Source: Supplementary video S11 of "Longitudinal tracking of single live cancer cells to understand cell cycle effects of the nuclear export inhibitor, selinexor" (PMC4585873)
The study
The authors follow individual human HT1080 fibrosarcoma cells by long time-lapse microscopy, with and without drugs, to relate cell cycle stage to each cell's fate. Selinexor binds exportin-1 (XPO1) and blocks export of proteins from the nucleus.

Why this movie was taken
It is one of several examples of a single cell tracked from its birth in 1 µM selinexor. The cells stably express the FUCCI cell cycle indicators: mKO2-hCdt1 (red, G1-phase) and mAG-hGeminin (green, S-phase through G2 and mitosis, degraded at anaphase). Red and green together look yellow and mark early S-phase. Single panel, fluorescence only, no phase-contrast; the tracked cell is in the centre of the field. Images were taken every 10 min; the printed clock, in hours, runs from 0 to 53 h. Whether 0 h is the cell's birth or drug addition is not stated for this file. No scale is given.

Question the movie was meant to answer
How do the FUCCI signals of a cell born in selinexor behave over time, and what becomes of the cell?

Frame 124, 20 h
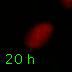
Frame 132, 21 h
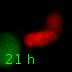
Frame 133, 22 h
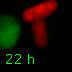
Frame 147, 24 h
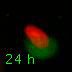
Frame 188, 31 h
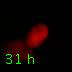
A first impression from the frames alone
The track probably jumps from the birth-tracked cell to a neighbouring G1 cell. Seen: the bright bar central at 21 h is most like the bright bar leaving at 22 h, while a dimmer, narrower nucleus becomes central and remains smaller afterwards. Inference: a crawling encounter caused a tracking swap. If so, the roughly 50 h birth-to-death history joins two cells, which matters for any G1 duration or fate taken from this file.

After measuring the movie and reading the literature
Published single-cell track probably switches cells at 22 hours
A movie presented as one cancer cell followed from birth to death in selinexor probably changes to a neighbouring cell about 22 hours in, when two red nuclei touch, so its 52-hour history would join two cells.

The tests that would settle this cannot be run: full-field images are not supplied and phase-contrast is stated to be unavailable. One test, position, went against the claim. With that said first, the remaining evidence favours a swap, in one event in one movie.

Movie S11 is offered as a single HT1080 cell born in selinexor that stays in G1 and dies at about 52 h. In frames 131-132 a dimmer red nucleus touches the tracked one. In 132 the bright bar is central; in 133 it lies at the top and a dim, narrow nucleus takes the centre; then the bar leaves. Fitting both together, the tracked nucleus held 50-56k units of red and the neighbour 27-34k. In 5 of 5 following frames the central nucleus holds 28-34k, while the departing bar holds 69k in 133. Both are in the same image, so focus or exposure is no explanation. Without a swap the two would have to change by -0.64 and +0.75 in log units in 10 min, reciprocally; the largest one-frame change of the central nucleus across frames 61-311 is 0.49. Its area drops by about 35-40% and stays low.

Against: the nuclei need less movement if they are not swapped (about 23 against 37 px summed). The tracked nucleus had already compacted to 274 px in 132. Brightness drifts, doubling in the next 2.5 h. Fitted totals of touching nuclei are noisy: in a second encounter (234-244) the pair ratio inverted in 1 of 8 frames, though peak intensity kept its order in 8 of 8. I put the swap at about 85%.

The source does not mention it. Fig. 4c plots the record as one cell, and its green spikes coincide with green neighbours crossing or touching the centre, so the quantified trace used this track. Fig. 5 and Fig. S1 do not identify this cell. Cells were tracked by eye. Switching cells is a recognised error (CellMAPtracer, opened); only this instance is new. None of five other movies showed a clear swap, mostly from sampled frames.

The consequence is modest. The nucleus that dies is red from the encounter to death, about 31 h, well beyond the 4-6 h G1 given for untreated cells, so death after a prolonged red state still stands for it. What is lost, if the swap is real, is its birth time and the 52 h figure. How the error arose, and whether other tracks share it, is untested.

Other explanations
1. Continuous cell: one nucleus dims and the neighbour brightens reciprocally in 10 min. For: shorter displacements; brightness does change with squeezing or focus. Against: both changes exceed the largest of about 250 one-frame changes, and must occur together in opposite directions. About 12%, including lasting compaction by the collision, for which 131-132 (306, 274 px) is real support but which does not explain the bright bar leaving.
2. Focus, exposure or display change. Against: both nuclei are in the same frame with pair ratio 0.51-0.66 before and 0.43 at 133. Under 2%.
3. Missing or spliced frames. Against: clock and frame differences regular. Under 2%.
4. Swap later reversed. Against: area stays low to 311; in the 234-244 encounter the central nucleus keeps the higher peak in 8 of 8 frames. About 5% given a swap.

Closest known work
Nearest opened: PMC7927118 CellMAPtracer, which says a tracker may switch to another cell in FUCCI movies and offers manual correction. Same: the kind of error. Left as new: only this specific case in S11/Fig. 4c.
PMC4585873 (source, opened): same movie, swap not mentioned.
PMC5503625 (opened): same drug and cell line, two investigators tracked independently; S11 not discussed in passages read.
Not opened, abstracts only: PMC11809811 (misidentified cell corrupts its lineage), PMC2858025 (user errors in manual tracking), PMC13106940 (identity switching). No correction to the source found in one search.

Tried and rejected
Position test: came out against the swap, kept as counter-evidence. Summed red as a lasting identity mark: rejected, it doubles within 2.5 h. Pair ratio of totals as a mark in contact: noisy, 1 of 8 control frames inverted (236). Step detector on S12-S14: hits in S13 and S14 were false (S13 turns green; S14 mitosis and phase-contrast), so not a clean negative control there. S12 dip at 213-226: one nucleus fading and recovering in place, not a swap. Earlier swap in S11: none seen in sampled frames 1-68.

